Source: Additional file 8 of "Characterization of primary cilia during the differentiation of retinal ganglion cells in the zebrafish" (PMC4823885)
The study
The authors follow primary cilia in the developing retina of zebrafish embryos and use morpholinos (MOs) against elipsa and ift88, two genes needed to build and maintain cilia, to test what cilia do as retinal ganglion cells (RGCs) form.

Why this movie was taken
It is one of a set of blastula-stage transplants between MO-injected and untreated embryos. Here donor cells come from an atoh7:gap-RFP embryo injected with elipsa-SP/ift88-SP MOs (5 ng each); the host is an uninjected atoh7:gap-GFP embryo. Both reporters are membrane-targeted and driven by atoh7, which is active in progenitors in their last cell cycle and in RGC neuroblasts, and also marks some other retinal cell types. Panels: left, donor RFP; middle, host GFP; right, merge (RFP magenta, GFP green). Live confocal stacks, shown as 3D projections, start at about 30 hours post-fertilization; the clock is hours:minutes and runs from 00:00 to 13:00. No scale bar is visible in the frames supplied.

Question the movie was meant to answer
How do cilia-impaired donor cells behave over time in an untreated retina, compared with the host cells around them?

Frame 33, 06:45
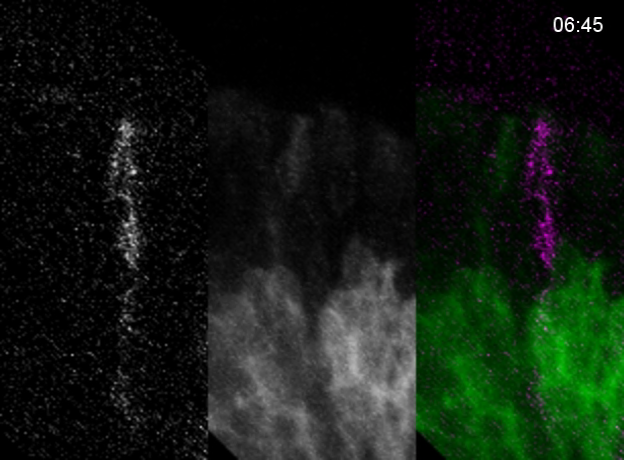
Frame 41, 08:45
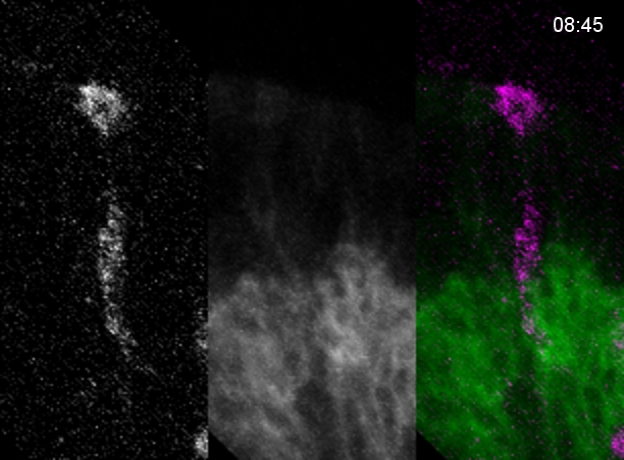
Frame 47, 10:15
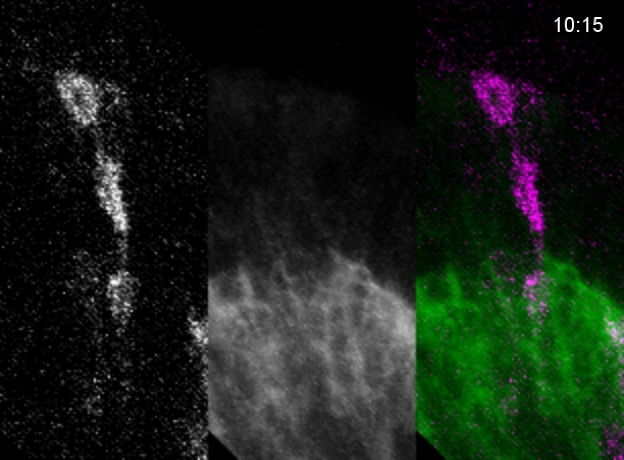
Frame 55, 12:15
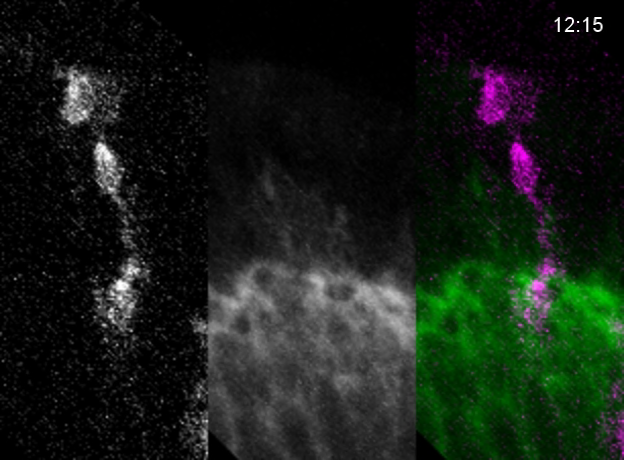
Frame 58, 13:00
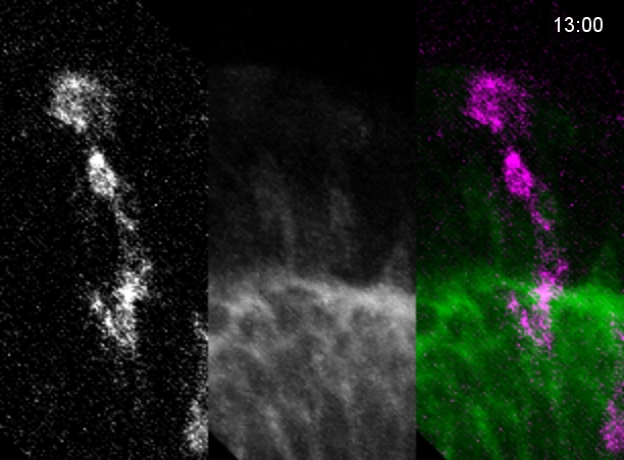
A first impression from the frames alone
A cilia-impaired atoh7-positive soma moves basally to the RGC layer, then reverses and climbs back to mid-depth. Frames: the deeper gap-RFP body shifts basally and straddles the host RGC border by 08:00. After 09:15 its soma climbs and stops short of the apical margin around 11:15, while the host border barely moves. Known: RGCs normally finish basal translocation and stay, whereas young horizontal cells can turn back apically. Inference: the cell may be a horizontal or other inner nuclear layer precursor, or a cell that tried RGC translocation and failed to anchor. The second reading would make cilia relevant to stable basal positioning. Two overlapping cells parting could mimic the reversal.

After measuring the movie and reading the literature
Donor cell body appears to climb back
In the one column that could be followed, a cilia-impaired cell body sinks to the edge of the ganglion cell layer and then appears to climb back; only the last 7.5 µm is cleanly one body, and the one control cell tracked makes a similar climb, so nothing here points to cilia.

Neurons born from atoh7+ progenitors start near the apical surface and travel to their layers. Ganglion cells go basally; amacrine and horizontal precursors go to the middle and may wander or turn back. The finding was that a cilia-impaired donor soma reached the ganglion cell layer and climbed away, perhaps for want of a cilium.

First, the limits. This is one column in one embryo, in projection, without nuclear, fate or cilium markers. Whether one soma made the whole journey cannot be tested on these data.

An apical movement is in the pixels. The deeper body lies at the host border at about 08:00 (y 276 px) and at y 171 px by 11:15, about 19 µm on a scale inferred from the figure bar. Landmarks and the lower donor body do not follow, so drift is not the cause. Only the last 42 px (7.5 µm) belong to a cleanly resolved body.

From frame 44 a second body stays at the border. Before that the label is a long rod. I simulated the options at the movie's noise: a bare soma is too short for most of the window, but two somata and one soma with a basal process give overlapping profiles. Frame 39 looks like two equal parts; frames 40-42 look like one main body with a weak tail. The lower body brightens abruptly at frame 44, which suits neither version neatly and may be a focus change. So the reversal may be one soma turning back (about 45%) or two bodies parting (about 40%).

The cilia reading has no support. In the control-MO donor column (Additional file 6) the one soma tracked, with a basal axon, goes from 77 to 143 px from the basal line between 00:30 and 02:15, then back to about 90-101 px; a cruder measure gives a larger peak and a less complete return. The control came back and the morphant did not, a difference of one against one that differing fates could explain. The other three movies were checked only by eye.

The paper reports cells that are delayed or 'remaining in the outer retinal layers' in 2 of 5 embryos, citing this movie, and marks both bodies in Fig. 10b, whose panels skip the interval in question. The end state is published; the path is not. Bidirectional movement in this lineage is known. A horizontal-cell turn fits in size, but is reported from about 55 hpf, later than this window at about 38-41 hpf. What remains is a modest, ambiguous instance of known behaviour.

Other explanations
1) The lower body is the climbing cell's own basal arbor at the proto-IPL (a sub-case of the one-soma version): about 20%. For: linking process; centre at y 292-305 on the bright band at 292-303 in f49-58; soma-plus-process fits f40-42. Against: it extends to about y 345, inside the RGC layer, and looks like a soma with dendrites; authors mark it as a cell.
2) Horizontal-cell turn: about 7%. For: right size (21.3 µm apically). Against: reported apical migration starts about 55 hpf, here about 38-41 hpf; the body is bipolar.
3) RGC-fated cell that fails to anchor for want of a cilium: about 4%. Against: control excursion; a donor body in the same column stays at the RGC border; no cilium or fate readout. Not against it: the morphant body alone failed to return.
4) Drift or focus artefact producing all of the motion: about 3%. Landmarks and lower body do not follow it. A focus change may still explain the f43-44 brightening.

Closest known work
Nearest, opened: PMC4529032. atoh7-lineage inhibitory neurons go about 24.6 µm basally, then move with low persistence; HCs return 21.3 µm apically. Same: basal then apical movement of similar size. Differs: unmanipulated cells, ptf1a markers. What is left as new: only one possible example in a cilia-morphant donor.
PMC9208757 (opened): bidirectional horizontal-cell migration, apical phase from about 55 hpf; later and multipolar.
PMC5767219 (opened, a check, review): RGC translocation then random fine positioning within the layer; photoreceptor precursors seen basally before apically.
PMC3485567 (opened): in 80% of cases the sister of an RGC is a progenitor that divides again; fits a column with bodies at several depths.
PMC2791877 (abstract only): stochastic nuclear migration of retinal progenitors.
PMC4823885 (source, opened): end positions only. No paper on cilia-dependent soma reversal was found in a limited search.

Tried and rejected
Drift (rejected). Spliced or repeated frames in the window (none). A single body in f44-51 (rejected). A bare compact soma over most of f36-43 (does not fit; f36 and f41 alone, sigma 20-23, are compatible with it). Two somata in f38-43 as proven: withdrawn, because simulated soma plus process gives the same profile. My earlier claim that a lower component sits at y 282-303 in all of f37-43 was wrong: it is missing in f40-41. Horizontal-cell turn (timing and shape do not fit). Cilia-specific reversal (comparable control excursion; n = 1 each, so equal rates are not shown). Intensities are display values from a rendered projection.

